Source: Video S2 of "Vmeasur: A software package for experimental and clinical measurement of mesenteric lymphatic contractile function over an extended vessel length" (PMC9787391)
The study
The authors inject blue dye under the serosa of the bowel wall of anaesthetised male Sprague-Dawley rats, film the exposed mesentery through a surgical stereomicroscope (25×, reflected white light), and measure the width of dye-filled lymphatics with their own R package.

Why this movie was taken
It is the software output for one example vessel. A region of interest was cut from a wider recording and rotated so that one lymphatic segment runs vertically. The vessel is blue from the dye (which of the three dyes used is not stated). The green line is the computed vessel edge, from a threshold on the red channel; patches under 10 pixels are dropped. White spots are light reflections; overexposed areas left out of the measurement are meant to be purple. Single panel, no printed clock or scale bar. Recorded at 22 frames per second, about 30 s; 13.7 µm per pixel if not rescaled, so about 4.9 mm long.

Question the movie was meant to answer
How does the outlined width behave over time and along the segment, and does the outline follow the visible vessel?

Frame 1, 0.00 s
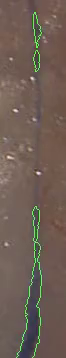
This is a collecting lymphatic in the rat mesentery, a vessel that carries lymph from the gut wall toward the mesenteric nodes. From other work, its endothelial tube is wrapped in lymphatic muscle, and one-way valves divide it into pumping units called lymphangions. Pacemaker depolarisations open calcium channels in the muscle, and the resulting contraction spreads between coupled cells and expels lymph; the vessel then relaxes and refills while the valves limit backflow. Dye taken up from the bowel wall marks the lymph, so the movie can test how width changes over time along several millimetres, and whether the outline tracks those changes.

At this instant the segment is filled very unevenly. One end holds a broad, dark column of dyed lymph, roughly 0.2 mm wide at the stated scale, which tapers into a long, faint thread. The thread shows that the vessel continues where the outline is missing: its lumen holds too little dye to pass the threshold, so the gap is not zero diameter. The narrow stretch could be actively contracted or passively underfilled, and one frame cannot separate these. The pinches in the outline could be valve sites, but no leaflets are resolved, and flow direction is not yet evident.

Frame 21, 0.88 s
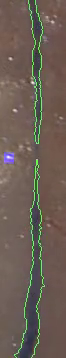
The segment is refilling: the thin stretch regains dyed lymph and widens, as expected if its muscle is relaxing after a contraction. In under a second, the outlined lumen advances by about 1 mm from one end and 0.6 mm from the other, shrinking the gap from nearly 2 mm to about 0.2 mm, with most closure after about 0.6 s. The two swellings beyond the thread also widen and darken, so lumen volume is really increasing there.

The broad column stays about as wide, so it shows no sign of emptying into the thread; some lymph probably enters from beyond the field. Passive distension by that inflow could look the same as muscle relaxation. The approaching tips do not prove two opposing flows, because the faint lumen may simply be crossing the threshold progressively. The waist between the two swellings stays in place as they fill, which favours a fixed valve site, though leaflets remain unresolved.

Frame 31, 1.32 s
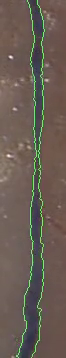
The lymphatic keeps refilling, and dyed lymph now forms an unbroken outlined column along the whole segment. The remaining gap closes by about 1.01 s, in under 0.15 s. Widening then slows, as expected of a vessel approaching its relaxed diameter. The stretch beside the two swellings grows from roughly 65–90 µm to 115–120 µm, while the junction where the gap closed reaches only about 45 µm. That neck could be a valve region, a late-relaxing band of muscle, or a poorly filled stretch whose edge is underestimated by the threshold.

The waist between the swellings also roughly doubles, to about 0.1 mm. Its fixed position still fits a valve site, but it is clearly distensible, so muscle tone or low filling probably sharpened the earlier pinch. The broad column again does not narrow while other parts widen, strengthening the case for net inflow from outside the field. Its direction remains unresolved.

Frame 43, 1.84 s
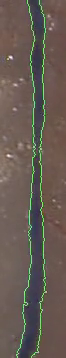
The lymphatic is still in its filling phase: the whole segment widens, with no new contraction visible. The late-filling neck distends most, from about 45 µm to roughly 90 µm, quickest in the first 0.2 s. The stretch beside the two swellings reaches about 150 µm, and the waist between them about 130 µm. Falling muscle tone and rising filling pressure probably act together here, and diameter alone cannot separate them. The neck's continued opening argues against a rigid narrowing; late relaxation or slow filling fits better, though its darkening lumen may also move the threshold edge outward.

The broad column now gains width too, by roughly a tenth. Because every region expands together, redistribution within the segment cannot explain the refilling, so lymph must be entering from outside the field. Its direction is still unknown. Small indentations persist on opposite sides of the broad column and could mark a valve insertion, but leaflets are not resolved and edge-tracing error is possible.

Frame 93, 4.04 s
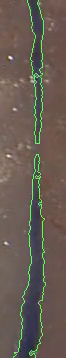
The lymphatic finishes filling and then contracts, from its narrow middle region outward. The stretch beside the two swellings peaks near 170 µm at about 2.6–2.9 s, then falls to roughly 120 µm by 3.7 s and 100 µm by 4.0 s. The neck closes below threshold again, leaving a 0.15 mm gap in the outline; this is dye-poor lumen, not proven closure. Rapid narrowing from a well-filled state, recurring where the thread was at the start, favours phasic muscle contraction over simple underfilling, probably a calcium-driven shortening.

The narrowing is not simultaneous. The neck and the lumen next to it are already shrinking at 3.3–3.5 s, while the near part of the broad column holds near 235 µm until about 3.5 s and is still about 190 µm at 4.0 s. The swellings also lag and narrow less. This fits a contraction that starts near the neck and spreads both ways, though displaced lymph could delay the outer regions. The broad end reached about 280 µm before the contraction and stays there, so it shows no clear storage of expelled lymph. Near the swellings, reflections beside the wall cut into the outline, so width there is unreliable.

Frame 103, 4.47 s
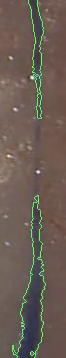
The contraction deepens and keeps emptying the near part of the broad column, which had begun to narrow before 4.0 s. There the lumen falls steadily from about 190 to 125 µm; roughly 0.5 mm farther toward the broad end, it falls less, from about 195 to 145 µm. Over the whole beat, half of the dye loss comes at about 3.9 s around the neck and at about 4.4 s some 1.4 mm farther along, a spread near 3 mm/s. In the wider recording of this vessel (Video S1) the broad end lies toward the bowel, so this arm of the spread probably runs against the expected direction of lymph flow. Conducted excitation could explain it, but isolated lymphatics conduct at 8–10 mm/s (PMC7600536), so slow shortening or progressive emptying probably contributes.

The gap in the outline lengthens to about 1 mm, with faint dye still marking an open or incompletely emptied lumen. The swelling next to the narrow stretch also shrinks, from about 160 to 120 µm, so both sides lose volume. The broad end stays near 275 µm without gaining width, so it is not visibly storing lymph. The narrowing fades before reaching the paired indentations, so they do not clearly mark its limit, and no valve is resolved.

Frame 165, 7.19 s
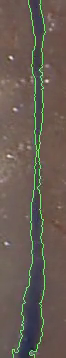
The lymphatic completes its contraction, stays emptied briefly, then relaxes and refills. Narrowing extends both ways from the neck: the gap in the outline grows from about 1 mm to 2.6 mm by 5.4 s and holds there until at least 5.8 s. The swelling beyond the waist falls from about 150 to 100 µm, so it joins the beat rather than storing the displaced lymph. Faint dye persists throughout, so the lumen is not shown to be sealed.

Refilling is visible by 6.3 s and is fastest after 6.75 s. Outlined patches reappear separately, which favours distributed relaxation and threshold crossing over one advancing dye front. The neck, emptied first, again recovers last, still only about 30 µm wide at 7.2 s. The loss of outline stops where the thin lumen widens steeply into the broad column, about 0.6 mm short of the paired indentations, while the broad end stays near 270–280 µm. A lymphangion boundary at that step is possible, but the indentations do not mark it and no leaflets are resolved. Gap closure recurs about 6 s after the first, a rhythm near 10 per minute that strengthens the case for pacemaker-driven contraction.

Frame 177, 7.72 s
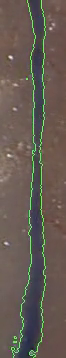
The lymphatic is in the same late filling phase as in the first cycle: its muscle has probably relaxed, and the incoming lymph is distending the wall. The neck opens steadily from about 30 to 70–80 µm, at nearly the same pace as about 6 s earlier. Just toward the broad end from it, the lumen widens from about 70 to 130 µm, while the stretch beside the swellings gains only about a third, to roughly 135 µm. The segments that were narrowest are therefore catching up.

The waist between the swellings reaches about 130 µm, and the broad end shows no clear loss from about 280 µm, so lymph is again probably entering from outside the field. The neck's repeated lag and reopening suggest a local property, perhaps stronger tone or a valve region, rather than a fixed obstruction.

The outline smooths where a reflection had notched the wall near the swellings, so that earlier dent was not a real constriction. Tiny loops off the vessel are tracing errors.

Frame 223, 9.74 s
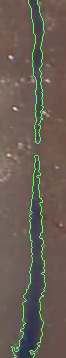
The lymphatic tops off its filling, then begins another contraction. The stretch beside the swellings peaks near 170 µm at about 8.4 s and falls to roughly 130 µm by 9.1 s and 85–90 µm by 9.7 s. The neck opens to about 100 µm, then drops below threshold, leaving a gap in the outline of about 0.17 mm. A near-identical gap appeared 5.7 s earlier after a similar peak, so both the rhythm and the first site to lose its outline repeat. That fits a pacemaker-driven beat, with the neck emptying most completely because it starts narrowest.

The near part of the broad column still widens until about 8.7 s, to roughly 230 µm, while the stretch beyond the neck is already shrinking. This lag of about 0.3 s fits excitation spreading toward the broad end, though displaced lymph could be delaying that narrowing. Both swellings also shrink, mainly after 9.1 s. The broad end gains no width, and may be about a tenth narrower, so this beat gives no sign that it stores the expelled lymph.

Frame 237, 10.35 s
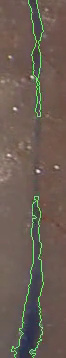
The second contraction deepens, emptying the lymphatic away from the neck in both directions, much as in the previous beat. The gap in the outline lengthens from about 0.16 to 1.1 mm, mostly between 9.82 and 10.26 s. Faint dye still runs through it, so the lumen is not shown to be sealed.

The near part of the broad column narrows from about 170 to 110 µm. Roughly 0.4 mm farther toward the broad end, the lumen loses a similar share, from about 170 to 115 µm. The broad end stays near 260 µm, so this contraction, or the emptying it causes, fades before reaching it.

The waist between the swellings tightens from about 80 to 25–30 µm, and a second pinch forms where the nearer swelling meets the narrow stretch. The swellings themselves lose little width. Lymph is probably retained between sites that narrow more strongly, either valve regions or bands of stronger muscle shortening. The waist's fixed position supports a valve site, but no leaflets are resolved, and a reflection lies beside the second pinch.

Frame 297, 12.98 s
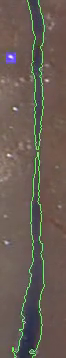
The lymphatic finishes its second contraction, stays emptied for about a second, then relaxes and refills. By 11.2 s the region without continuous outline spans about 2.6 mm, matching the first beat's extent; faint dye still runs through it.

On the broad-column side, a pocket nearer the neck flickers in and out of the outline between about 11.1 and 11.5 s, while lumen about 0.4 mm closer to the broad end stays below threshold. Dye in that pocket does not rise until about 11.7 s, so the flicker is dye hovering at the threshold, not early relaxation behind the contraction. The pocket has nevertheless emptied less than its surroundings. The nearer swelling likewise keeps roughly 85–110 µm of dyed lumen beyond a tight waist, supporting local retention.

The outline changes little until 12.1 s; refilling then reconnects nearly the whole segment by 13.0 s. The waist reopens from about 30 to 100 µm, so it is not a fixed stricture. The neck recovers last for a third time, again about 6 s after the previous closure, while the broad end barely changes, so the rhythm and spatial pattern are stable.

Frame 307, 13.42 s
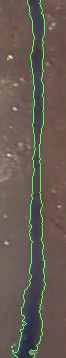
The lymphatic is in its late filling phase for the third time, with its muscle probably relaxed and incoming lymph distending the wall. The neck opens from about 20 to 65 µm, mostly between 13.1 and 13.3 s, and a continuous dyed column now spans the segment. The stretch beside the swellings gains about a third, to roughly 125 µm, and the lumen just beyond the neck toward the broad end widens from about 70 to 105 µm. The nearer swelling reaches about 170 µm and the waist about 120 µm.

The broad end holds near 260 µm, so it shows no loss to match these gains. That again points to inflow from outside the field, though its direction is unresolved. Similar neck widening occurred about 6 s earlier, which supports a repeating local delay in relaxation or filling.

The notch beside the nearer swelling disappears as its adjacent reflection fades, so the second pinch I described at 10.35 s was probably exaggerated by the tracing.

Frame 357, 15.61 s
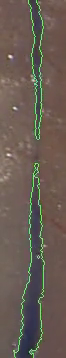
The lymphatic tops off its filling and then begins its third full contraction in the movie. The stretch beside the swellings peaks near 160–165 µm at about 14.5 s, then falls to roughly 100 µm by 15.3 s and 80–85 µm by 15.6 s. The neck widens to about 100 µm before dropping below threshold after 15.3 s, leaving a gap in the outline of about 0.3 mm. Peak and gap recur at about the same interval as before, a little under 6 s, as expected of a regular pacemaker.

The near part of the broad column stays near 190 µm until about 15.3 s, when the stretch beyond the neck has already lost over a third of its width, and only then narrows to about 150 µm. This repeated lag supports spread toward the broad end, though displaced lymph could delay the narrowing. The broad end stays near 270 µm.

The swellings shrink only modestly. Reflections return beside the nearer one as its wall draws in, making the outline jagged and local width unreliable.

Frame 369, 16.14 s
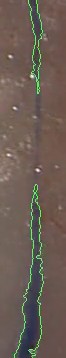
The third contraction deepens and empties the lymphatic away from the neck in both directions. The gap in the outline grows from about 0.3 to 1.2 mm, roughly two-thirds of it toward the swellings. That side retreats in sudden steps near 15.85 and 16.1 s, probably because a uniformly thin stretch drops below threshold almost at once, so the steps do not measure conduction speed. A faint dye streak again shows incomplete emptying.

On the broad-column side the lumen about 1 mm beyond the neck narrows from roughly 175 to 125 µm, mostly before 16.0 s. The broad end also loses about a sixth of its width, from roughly 280 to 235 µm, which it did not do in earlier beats. Weak contraction there, or drainage of its lymph, could explain this; it is not visibly storing expelled lymph. The small notch there dents only one wall and is probably a tracing error.

The waist tightens from about 85 to 25–40 µm while both swellings keep roughly 100 µm or more, repeating the local retention. A similar gap formed about 5.8 s earlier, so the rhythm holds.

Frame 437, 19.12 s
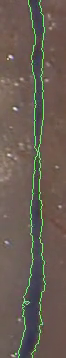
The lymphatic finishes its third contraction, stays emptied for about a second, then relaxes and refills. The gap in the outline reaches about 1.9 mm by 16.6–17.2 s, shorter than before, because lumen on the broad-column side keeps a thin outline. Strong narrowing still spans about 2.6 mm and ends at the same place, where the lumen steps abruptly to the broad column. This supports a lymphangion boundary, though no valve is resolved.

The waist shrinks to near the outline's limit while the swellings keep roughly 70 and 110 µm, again retaining lymph. Recovery starts slightly at both margins by 18.1 s, then most of the gap fills within 0.5 s. The neck reconnects last, again after about 6 s.

The broad column also narrows, from about 245 to 200 µm about 0.6 mm from its end, then partly recovers. In the wider recording (Video S1) this dip runs on along the column toward the bowel, and the column is still faint near 19 s while the middle is already refilling. It is therefore not simply this beat spreading; lower inflow from the bowel or drainage into the refilling middle fits better. Specular specks appear along that part of the vessel, so an optical contribution is possible.

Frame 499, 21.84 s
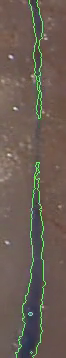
The lymphatic tops off its filling and then starts its fourth contraction, again with fast emptying after a slow fill. The stretch beside the swellings peaks at only about 150 µm near 20.5 s, about 6 s after the last peak but some 15% narrower than the earlier peaks. It falls to roughly 115 µm by 21.4 s and 60 µm by 21.8 s. The neck also opens less, to about 80–95 µm, and is again the first to pinch off, leaving a 0.6 mm gap in the outline where faint dye persists. The vessel is therefore less filled when this beat starts, probably because inflow has fallen or residual tone is higher.

At 21.4 s the near part of the broad column is still near 195 µm, and only then narrows to about 150 µm. The lag has now recurred in each beat, favouring spread toward the broad end, which itself barely changes during this contraction.

The nearer swelling keeps about 110 µm while the adjoining stretch thins almost to the outline's limit. Reflections roughen the outline there, but the dyed lumen thins well away from them too, so this narrowing is real, not just tracing error.

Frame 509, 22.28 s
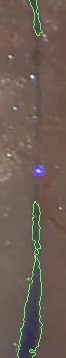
The fourth contraction deepens quickly, and it now empties even the nearer swelling below the outline's threshold. The gap grows from about 0.6 to 2.3 mm, nearly all by 22.19 s. The narrow stretch fades first; the waist drops out by 22.06 s, then the swelling. That swelling holds near 115 µm until it loses its whole outline within 0.13 s, while a faint dark patch remains. It has therefore probably thinned or lost dye without fully closing, which weakens my idea that it reliably retains lymph.

On the broad-column side, the lumen about 0.75 mm beyond the gap narrows from roughly 140 to 55 µm by 22.06 s, then pinches almost to the limit. A pocket about 100 µm wide stays outlined between pinch and gap, suggesting a stronger muscle band or valve region, though no leaflets are resolved.

The column just beyond the pinch also narrows, but the broad end shows no clear loss. The masked reflection did not create the gap, because the outline there had already disappeared.

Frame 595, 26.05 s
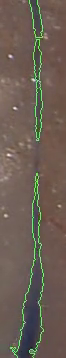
The lymphatic finishes its fourth contraction more completely than before, then refills late. By 22.9 s the loss of continuous outline spans over 3.5 mm, against 2.6 mm in the first two beats. It takes in the pocket beyond the neck and nearly all of the farther swelling, which earlier kept its lymph. Faint dye remains, so the lumen is not shown to be sealed. The emptied region also reaches about 0.2 mm past the pinch, so the boundary I proposed there does not fix how far emptying extends.

The vessel stays largely emptied until about 24.2 s, longer than the usual second. Recovery begins at both margins, then separate patches appear and merge, fitting distributed relaxation. At 26.05 s the neck still leaves a 0.4 mm gap, so reconnection is at least 0.9 s overdue on the 6 s rhythm, although the contraction began roughly on time. A stronger or longer contraction, or weaker inflow, could explain this; width alone cannot distinguish them.

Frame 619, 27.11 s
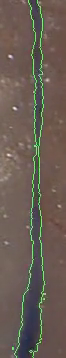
The lymphatic finishes its delayed refill, and no fifth contraction has begun. The neck reconnects between 26.9 and 27.1 s, about 8 s after its last reconnection, against roughly 6 s before. Its gap shrinks from about 0.4 to 0.2 mm by 26.4 s, almost wholly from the broad-column side, stalls for half a second, then bridges at only about 30–35 µm wide. In the first refill a similar remnant closed in under 0.15 s, so filling is slower here. Residual muscle tone or weak inflow could explain this.

Elsewhere the lumen widens gently: the stretch beside the swellings from about 85 to 105 µm, the waist from 50 to 75 µm. The pinch toward the broad end nearly doubles, to about 120 µm, so it too is reversible. The broad end is stable, so inflow from outside remains likely.

At the earlier rhythm, width would have peaked near 26.5 s, but the vessel is still widening. In other lymphatics stretch speeds pacemaking, so poor filling probably postpones this beat.

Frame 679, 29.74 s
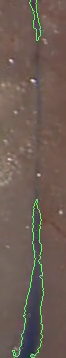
The lymphatic completes its slow refill and then fires its late fifth contraction, which is still deepening here. The stretch beside the swellings peaks at only about 140 µm near 28.4 s, against roughly 150 µm in the fourth cycle and 170 µm or more before that, then falls to about 60 µm by 29.3 s. The neck reaches only about 60–70 µm before losing its outline, and the gap grows from about 0.65 mm at 29.3 s to 2.2 mm by 29.7 s. The fourth beat reached similar gaps about 7.5 s earlier, so this one is roughly 1.5 s late. That fits slower filling postponing the pacemaker, although firing at ever smaller widths argues against one fixed diameter trigger.

The pinch toward the broad end stays near 170 µm until 29.3 s, then drops to about 50–70 µm, repeating the lag and again leaving a filled pocket. The nearer swelling loses its outline, as in the fourth beat, while the broad end barely changes. Faint dye still shows the emptied vessel where the outline stops, so these gaps are not proven closure.

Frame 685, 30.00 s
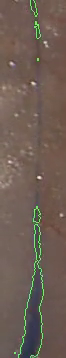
The fifth contraction is still emptying the lymphatic, now slowly, and the movie ends before any relaxation. Over about 0.26 s the gap in the outline grows only from about 2.2 to 2.3 mm, close to its extent 7.7 s earlier in the fourth beat. The farther swelling thins from about 80 to 50 µm and its outline breaks in two, so it too is losing lymph.

Toward the broad end, the pinch tightens to the outline's limit. The filled pocket narrows from about 110 to 75 µm and its outline divides, consistent with late muscle shortening there, although passive drainage could look similar. The broad end changes little.

A tiny outlined speck within the gap is probably residual dye crossing the threshold, not refilling. Faint dye still runs through the emptied stretch, so the outline follows well-filled lumen but misses the vessel at peak emptying. Gap length therefore measures loss of detectable dye rather than closure, and lymph movement and valves remain unresolved.

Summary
This mesenteric collecting lymphatic works as a segmented pump: phasic contraction of its wall muscle, known from other work to be paced by calcium-driven depolarisations, expels lymph, and relaxation lets it refill. The movie opens with the vessel largely emptied, and dyed lymph rejoins along it by 1.0 s. Width beside the swellings then peaks near 2.6–2.9, 8.4 and 14.5 s at about 165–175 µm, and near 20.5 s at only about 150 µm, an interval of nearly 6 s (about 10 beats per minute). Each contraction starts around a narrow neck and empties lumen on both sides. In the wider recording of this vessel (Video S1) the broad end lies toward the bowel, so lymph is expected to run from it toward the swellings. It stays 250–290 µm wide in most measurements, apart from a dip to about 225 µm around 16–18 s that is not locked to the beat. The fourth contraction empties furthest, over more than 3.5 mm by 22.9 s. Refilling is then slow, with the neck reconnecting only near 27 s. The next peak is late and smaller, about 140 µm near 28.4 s, and the fifth contraction is still in progress at 30.0 s.

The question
Partly answered. Width clearly cycles, and differently along the segment: the middle swings from about 170 µm to below detection, while the broad end changes little. The neck loses its outline first and reconnects last, and narrowing on both sides lags. Full or nearly full frames (1.84, 7.72, 12.98 s) show the outline following the dyed lumen well. Emptied frames (0.00, 4.47, 21.84, 30.00 s) show it missing a vessel still marked by faint dye. In the unoutlined wider recording, dye signal across the middle falls by roughly 60–80% per full beat, not to zero, so minimum width, and any ejection estimate based on it, is unreliable there. Reflections also notch or roughen the outline locally. Actual lymph movement, valve action and true closure remain unresolved.

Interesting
First, filling was already lower at the fourth peak, before the most extensive emptying, the slowest refill and a beat about 1.5 s late. In the wider recording the bowelward column was also narrower and fainter from about 17 to 21 s, so falling inflow may underlie the whole sequence, with less stretch delaying the pacemaker. The order is clear, but the cause is uncertain because it occurs once. Controlled steps in filling pressure in an isolated vessel, with membrane potential recording, would test it.

Second, narrowing reaches lumen about 1.4 mm from the neck roughly 0.4–0.5 s after the neck itself in the four complete beats, near 3 mm/s, and the far swelling lags by a similar or slightly smaller time. This suggests an origin near the neck with spread both ways; mid-segment origins were rare in isolated rat mesenteric lymphatics (PMC12148206). Conduction in isolated vessels is 8–10 mm/s (PMC7600536), so displaced lymph or slow shortening may add delay. Confidence is good for the lag and low for its cause. Calcium imaging of the muscle, with and without gap-junction block, would separate them.

Third, the swellings keep lymph in the second and third beats but the nearer one loses its outline in the fourth and fifth, while the broad end barely contracts. Lower filling before those beats, varying muscle recruitment between lymphangions, or changed outflow resistance could explain this. Confidence is moderate. Valve and smooth-muscle staining, with particle tracking of lymph, would help.

